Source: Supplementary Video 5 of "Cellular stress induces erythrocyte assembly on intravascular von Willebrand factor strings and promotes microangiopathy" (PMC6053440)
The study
The authors stress human erythrocytes in vitro, perfuse them through microfluidic channels coated with von Willebrand factor (VWF) or lined with human endothelial cells, and test how the cells behave there under flow. They also use patient blood and mouse models.

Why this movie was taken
It gives a three-dimensional view to accompany flat movies of the same kind of experiment. Erythrocytes stressed in hypertonic solution are perfused at 1.5 dyne/cm² over activated endothelial cells (probably histamine-stimulated HUVECs, as in the companion videos; not stated for this one). Imaging is label-free reflection interference contrast microscopy (RICM), focused on the luminal endothelial surface and taken at 5 frames per second. It is shown as one surface plot with an exaggerated z axis in the microscope software (German interface). Erythrocytes appear as white (flat) or red (elevated) rings. The side axes are in µm, labelled to 160 and 200. The interface shows a frame counter (of 297), not a clock; playback speed is not stated.

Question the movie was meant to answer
How do stressed erythrocytes behave at the surface of activated endothelium under flow?

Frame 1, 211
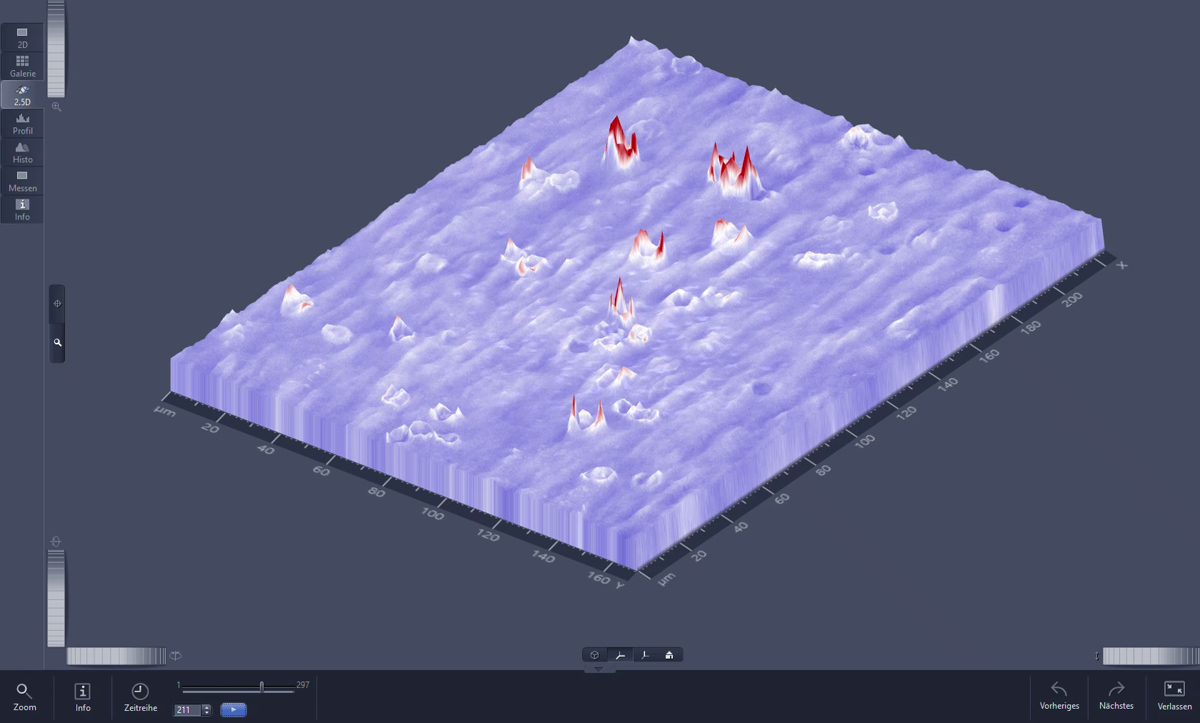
The system is a sheet of human endothelial cells with erythrocytes flowing over its luminal face. Resting endothelium normally lets red cells slide past, because the glycocalyx and the negatively charged, sialic-acid-rich red cell surface keep the two membranes apart. Both sides are altered here. Hypertonic medium draws water out of the erythrocytes, and in other work this stress raises cell calcium and exposes phosphatidylserine. Activated endothelial cells, if stimulated with histamine as is likely here, empty their Weibel-Palade bodies and put VWF on their surface, where some can remain anchored as strings. The experiment asks whether such red cells are captured under gentle shear of 1.5 dyne/cm², and how they move if they are.

At frame 211 of 297, about 42 s into the recording at 5 frames per second, some two dozen erythrocytes lie at the endothelial surface, singly and in small groups. Many are low rings, consistent with discoid cells lying flat. Several rise into steep, uneven rims, so these are probably tilted or attached along only part of their edge, although height here is derived from RICM intensity and is exaggerated. VWF is unlabelled, and one frame cannot separate attached cells from passing ones; later frames must show which stay put.

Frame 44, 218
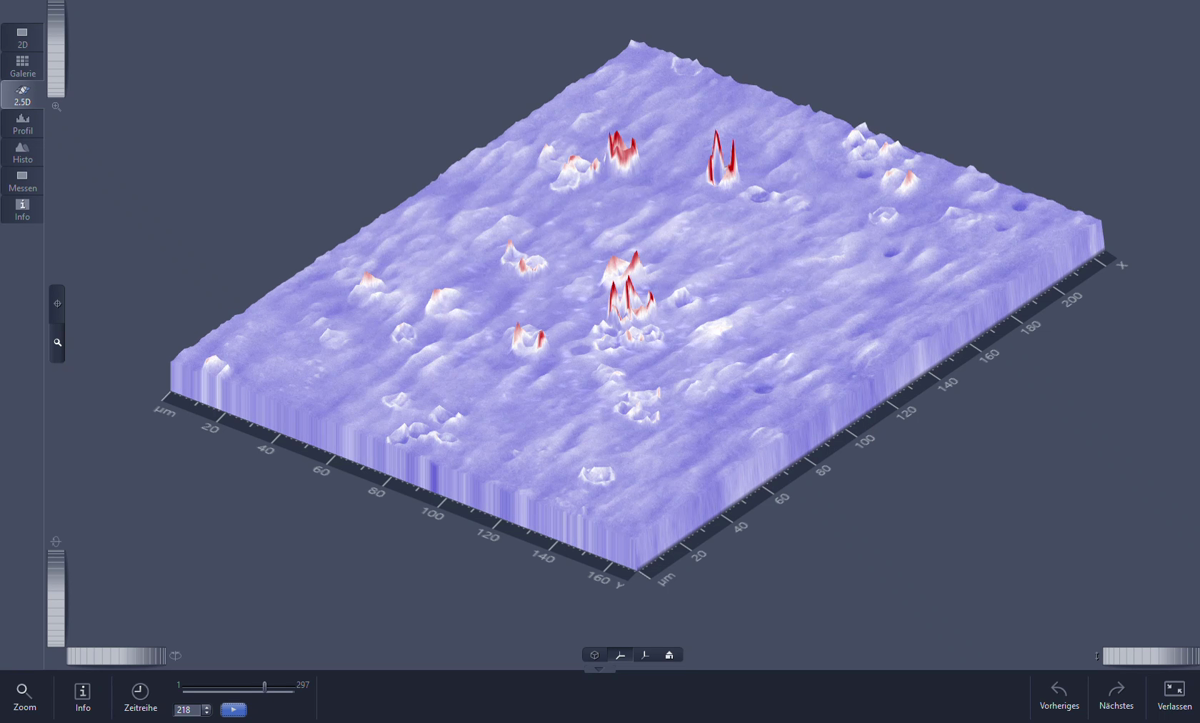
The erythrocytes now separate into two populations: some are held firmly against the endothelium while others travel over it. In 1.4 s (frames 211 to 218), more than ten cells or small clusters keep their places despite the drag, including two steep-rimmed cells upstream, a low ring lying beside each of them and the group mid-field, so real adhesion is holding them. Others move downstream in a common direction, one covering about 55 µm. That is roughly 40 µm/s, probably below the one to a few hundred µm/s expected for a free cell just above the wall at this shear, which suggests rolling or brief, repeated bonds. VWF is a plausible tether, but nothing here identifies it.

The rims of the held upstream cells change height from frame to frame, consistent with loosely anchored edges rocking in the flow. Travelling cells also show steep rims, so my earlier link between steepness and partial attachment is weak. Two travellers have met the mid-field group. One came in at about 35 µm/s and has braked hard against it; the other has only just arrived. Whether either is captured is unresolved.

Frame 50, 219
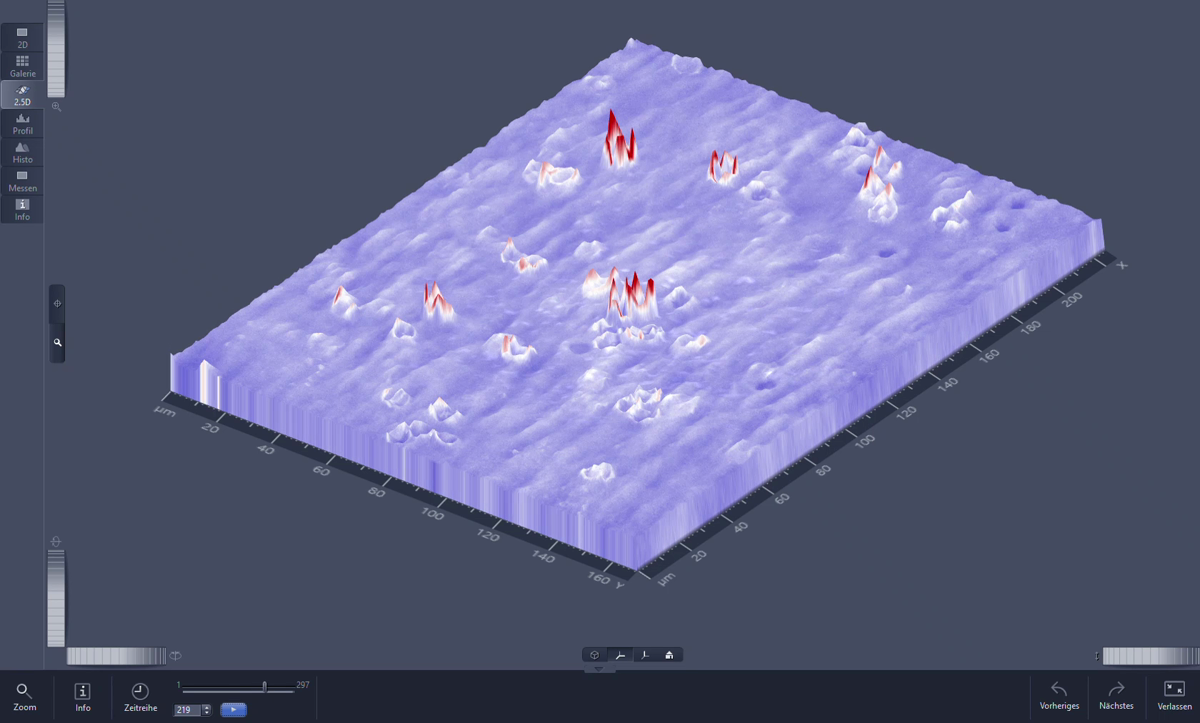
In this single 0.2 s step one travelling erythrocyte stops almost dead while another works past bound neighbours. The cell near the left edge of the sheet had been covering some 12–15 µm per step; now it advances only about 3 µm and its rim rears steeply. It stands clear of the held low pair it has already passed, though a low held ring lies some 15–20 µm downstream. Such abrupt braking with tipping fits bonds forming at one edge while drag lifts the rest. Later frames must show whether they last.

The cell that had just arrived at the mid-field group advances roughly 10 µm along its held neighbours and loses much of its rim height. It is not arrested, although it still touches the group. The one that braked there earlier stays, adding another steep rim. So contact with the same group slows one cell strongly and another little.

The two steep-rimmed upstream cells stay in place, yet one rim rises as the other falls. This suggests independent rocking about local anchors rather than a shared flow pulse. VWF tethers would allow such movement, but none are visible. The flatter front cells barely change, so broader contact probably holds them steadier.

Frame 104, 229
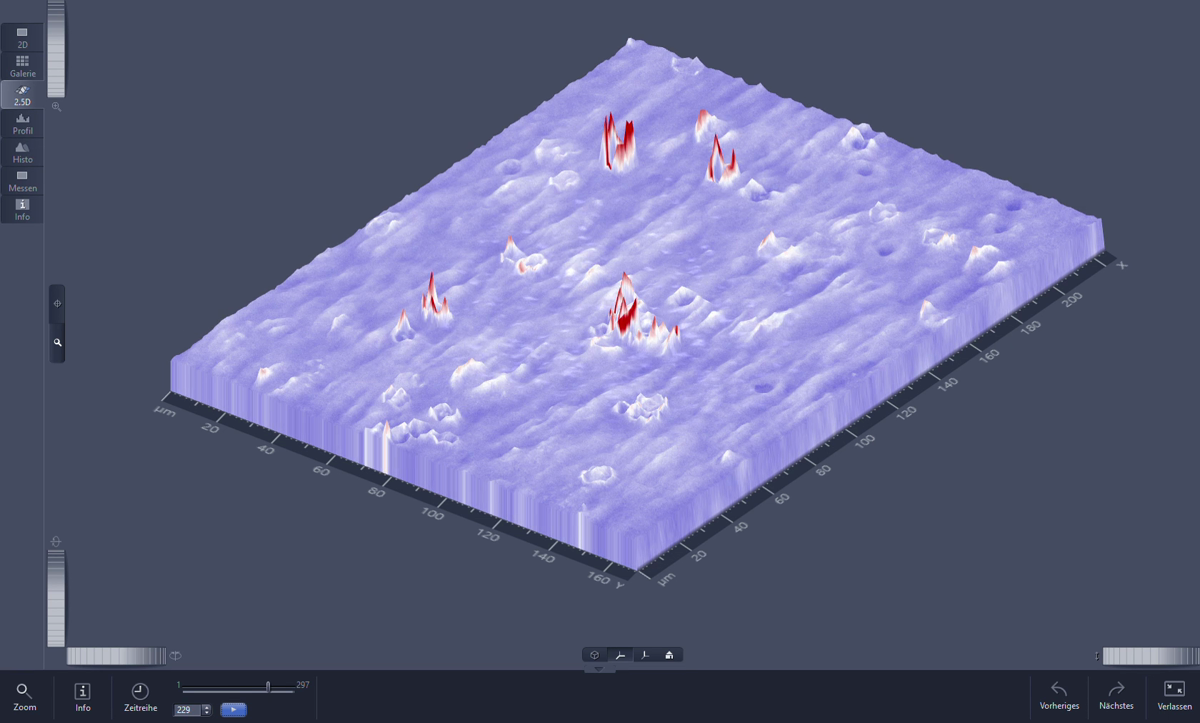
Passing erythrocytes are being captured. The steep cell that braked near the left edge has now kept its site for the full 2 s of this interval, rocking in place, so its bonds withstand the drag. Far upstream, another traveller comes in at roughly 15–20 µm/s, slows and settles by about frame 222 as a flat ring, which then stays while others pass. Neither had a bound cell immediately against it, so the endothelium itself is the likely partner, perhaps through VWF.

At the mid-field group there is an intermediate behaviour. The steep cell that braked there neither stops nor leaves; it inches downstream along its held neighbours at only a few µm/s while rocking strongly. Bonds that break at the rear as new ones form ahead would give such slow translocation, although crowding could also hold it back. The other cell that touched the group has escaped, travelling roughly 60 µm, about 30 µm/s, its rim alternately rising and sinking as if it rolled or flipped.

The two steep upstream anchors keep rocking without drifting and the front rings barely change. Another traveller has just drawn alongside the group; its fate is open. Binding strength could differ through local endothelial VWF or each cell's degree of stress; these frames cannot separate the two.

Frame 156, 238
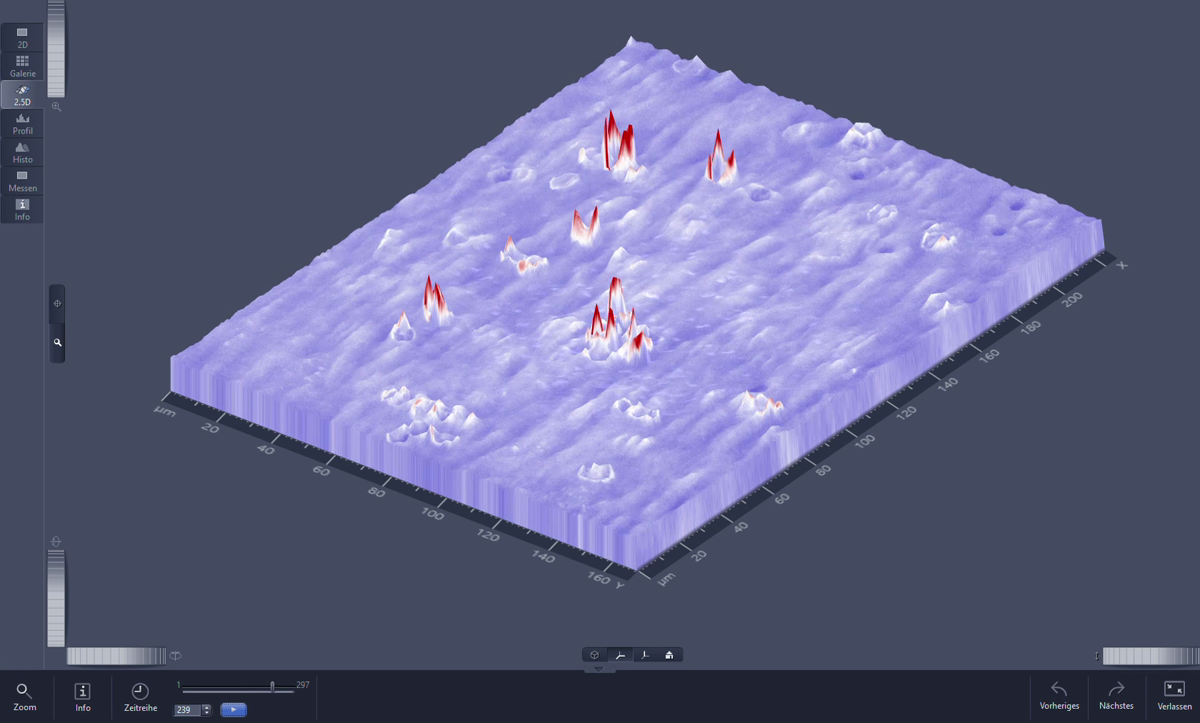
Passing erythrocytes appear to move in a stop-and-go pattern while most anchored cells outlast them. Over about 2 s (the counter reads 239), the two steep upstream cells, the captured cell near the left edge, the recently settled flat ring far upstream and the low front rings all hold, and the steep ones still rock. The steep newcomer in the mid-field group keeps inching along it.

One traveller creeps between the two upstream anchors at roughly 15–20 µm/s. It then seems to flatten and jump ahead faster, before slowing again with its rim raised upstream of the mid-field group. Another moves nearly 100 µm, at about 50 µm/s. Uneven speed within a single cell favours a few bonds forming and rupturing, since a fixed height above the endothelium would give steady motion. Tumbling could contribute.

One bond gives way. A flat ring held just upstream of the mid-field group since the first frame is gone by 234, just as a steep traveller runs into it, so collision may have knocked it loose; independent failure cannot be excluded. That traveller has now reached the group, which looks broader. The cell that had drawn alongside the group earlier probably slipped away downstream, although the crowded rims make its identity uncertain.

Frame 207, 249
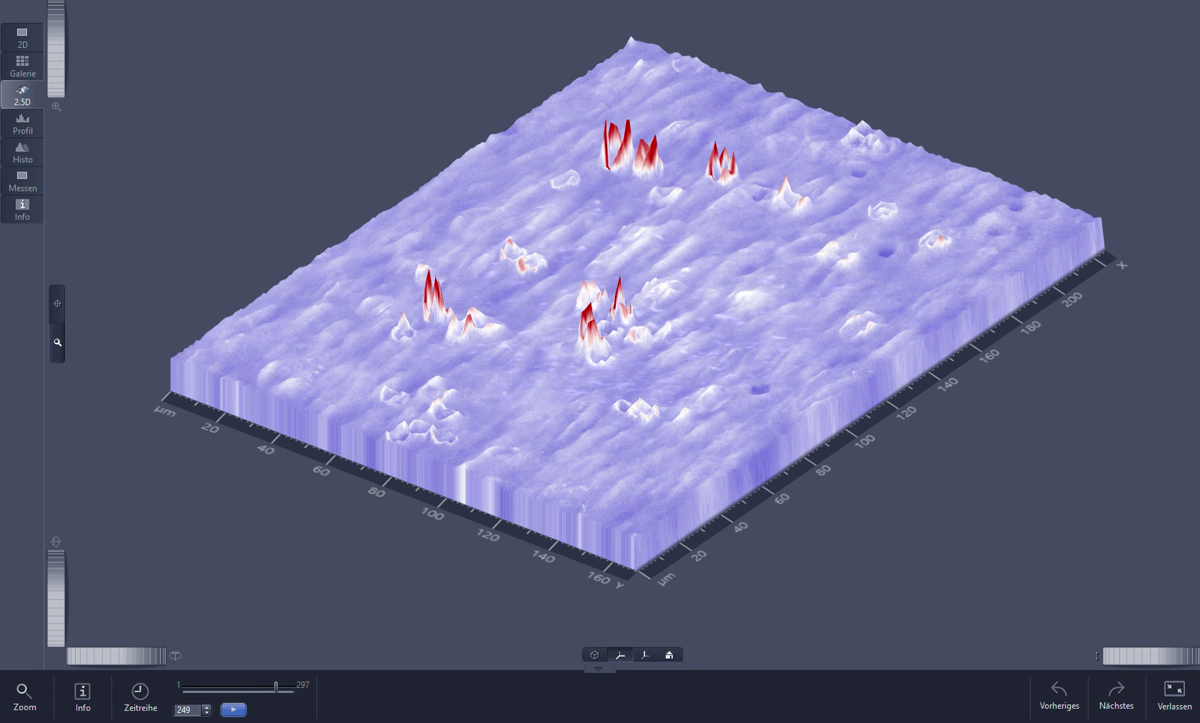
Anchored erythrocytes slow their travelling neighbours without lastingly capturing them. The traveller that had broadened the mid-field group works along its edge, slips off downstream within about 1 s and leaves the original bound core, in which the steep newcomer is still inching forward. It has moved only about 20 µm in the 6 s since 219, some 3–4 µm/s, about a tenth of the pace of cells passing freely. Another low cell has now drawn up against that core. The steep traveller upstream of the group catches up with the held low pair, is delayed there among crowded rims, and has probably moved on to the steep cell near the left edge.

A newly arrived cell moves at roughly 45 µm/s, slows to about half that, then speeds up and draws beside the far upstream anchor. Because it slows before reaching that anchor, collision alone is an unlikely brake, which favours intermittent bonds to the endothelium, perhaps through VWF.

The steep anchors still rock in place. A flat front ring held since the first frame, about 6 s, is lost at 242–244 just after another low cell runs into it; one ring is then seen moving off downstream. Collision may therefore break bonds as well as slow passing cells, and my suggestion that flatter cells are held more steadily is weakened.

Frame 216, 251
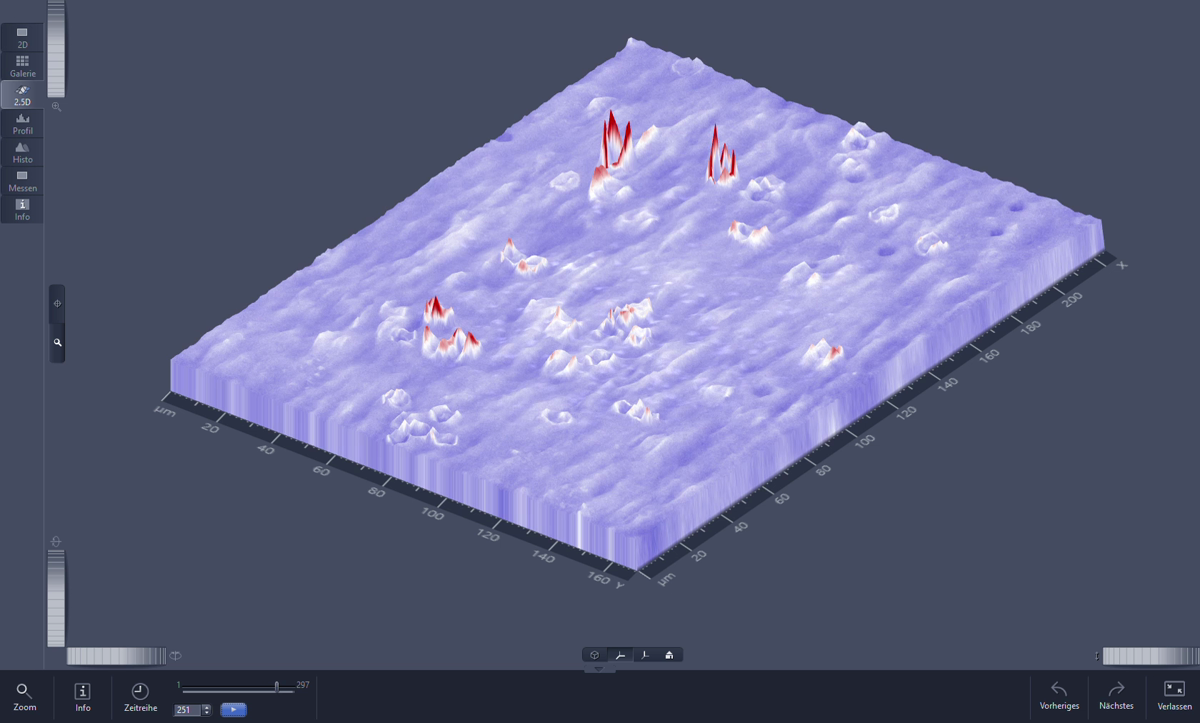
The mid-field group is loosening: some erythrocytes slip away while a bound core keeps its grip. In 0.4 s, steep cells on its downstream flank advance and lose rim height; at least one moves roughly 10 µm in the last 0.2 s, leaving a gap behind it. The flank had been occupied by the steep cell that braked there around 217 and crept along the group, so it has probably let go after more than 6 s, passing abruptly from slow creep to free travel as its last bonds failed. A low cell meanwhile reaches the core from upstream. The group therefore seems to be a few anchored cells with an exchanging fringe, held by weak bonds or crowding.

The traveller beside the far upstream anchor passes along its flank and emerges just downstream, while the anchor rocks but stays put. Another traveller covers about 20 µm. Both upstream anchors, the low pair and the downstream cluster hold.

A low ring also appears downstream of the group, without a clear path. It may have settled from the stream or moved too fast to follow. The two captured cells, steep near the left edge and flat far upstream, still hold about 6 s after arriving, away from this exchanging fringe.

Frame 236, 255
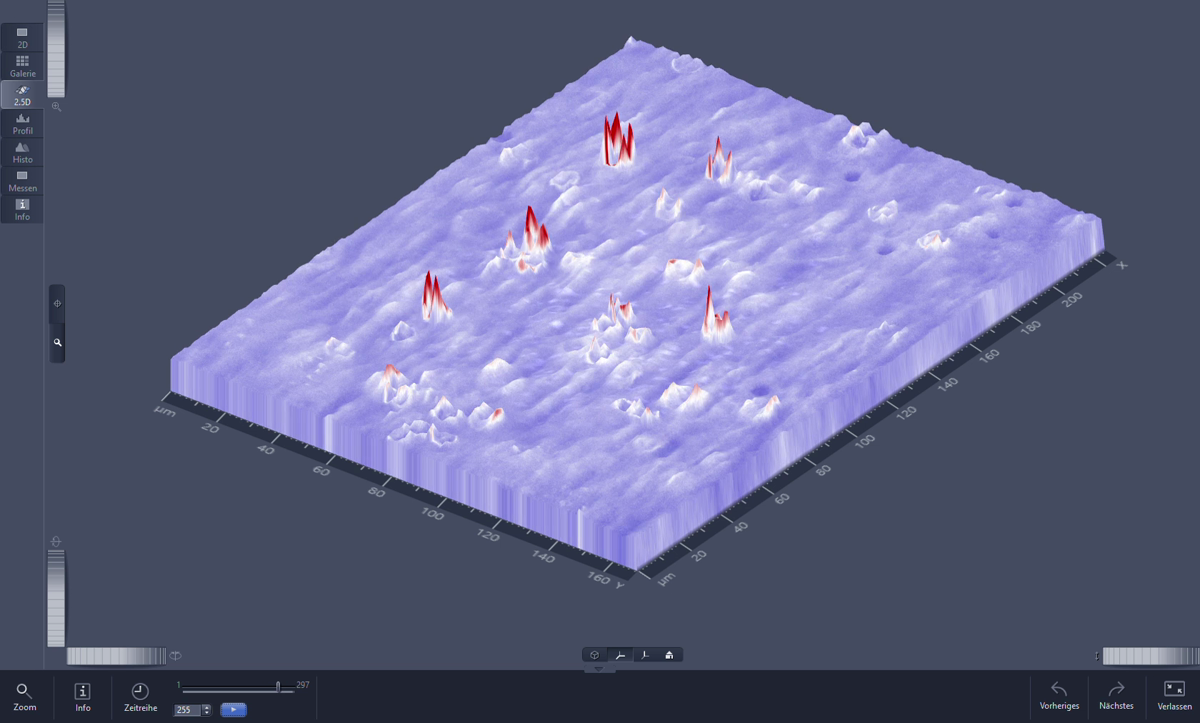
Held erythrocytes brake their neighbours again, but one traveller also brakes well away from any visible bound cell, which points to the endothelium itself as a partner. Within 0.8 s the cell leaving the far upstream anchor reaches the held low pair, almost stops there and rears its rim. A cell on open endothelium advances at about 60 µm/s, then slows to roughly 25 µm/s and also rises steeply. In that final step other travellers move about twice as far. A few bonds at one edge, perhaps to VWF, could hold that edge while drag tips the rest upward, although RICM intensity reports this height only indirectly.

The flow itself is not what pauses. Through the same four steps one traveller in a neighbouring lane and another across the sheet each advance a steady 5–10 µm per step, with no shared halt, so the braking belongs to the individual cell.

The mid-field core and both upstream anchors hold and rock, while the core's fringe cells leave at about 50 µm/s. The low ring downstream of the core vanishes after a brief stay, so it paused rather than becoming captured.

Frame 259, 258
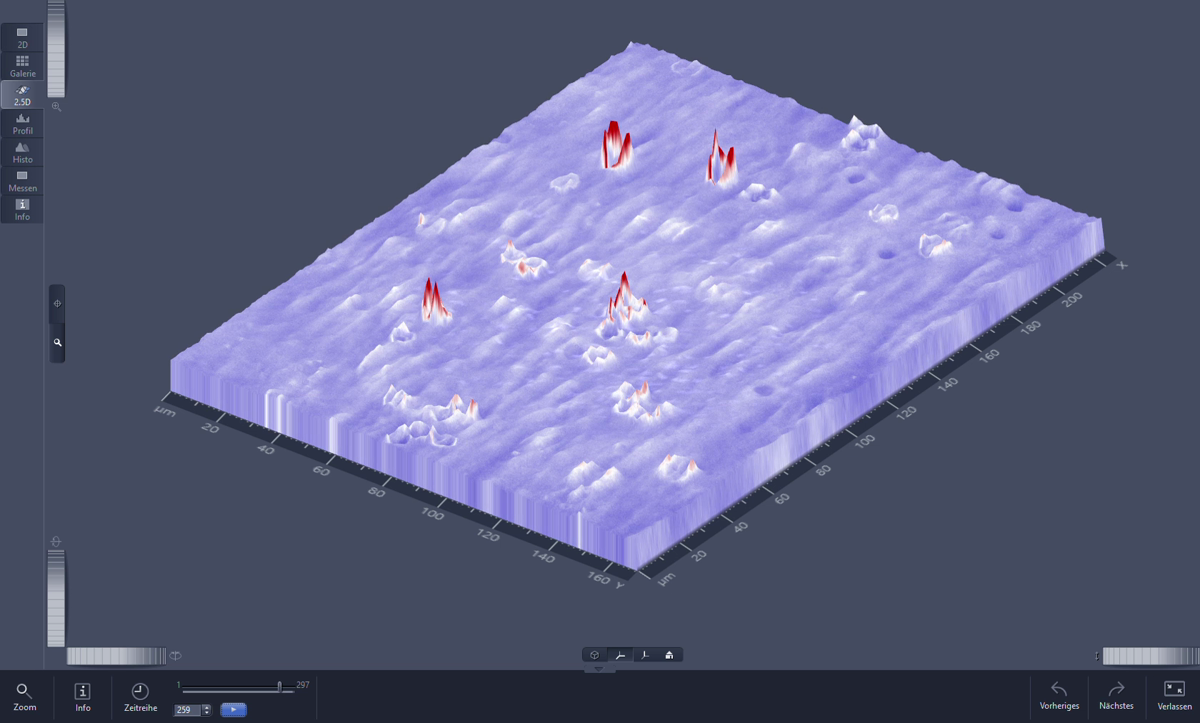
The endothelial brake on single erythrocytes proves brief, while a bound core again stops a passing cell. The cell that had reared on open endothelium covers only about 5 µm in the first step while another traveller covers roughly 12 µm, so a change in flow alone cannot explain its delay. It then lowers its rim, runs on at about 60 µm/s and draws up against the held low rings downstream of the core. This fits a few bonds, perhaps to VWF, giving way under drag. The steep cell beside the upstream low pair likewise flattens and slips off, leaving the pair in place.

A further traveller reaches the mid-field core at roughly 50 µm/s, then barely advances for about 0.4 s as the contact site rises steeply. Crowding or direct cell contact probably adds to endothelial bonds here. Earlier cells left after similar stops, so this is not yet capture.

Both far upstream anchors keep rocking without drifting.

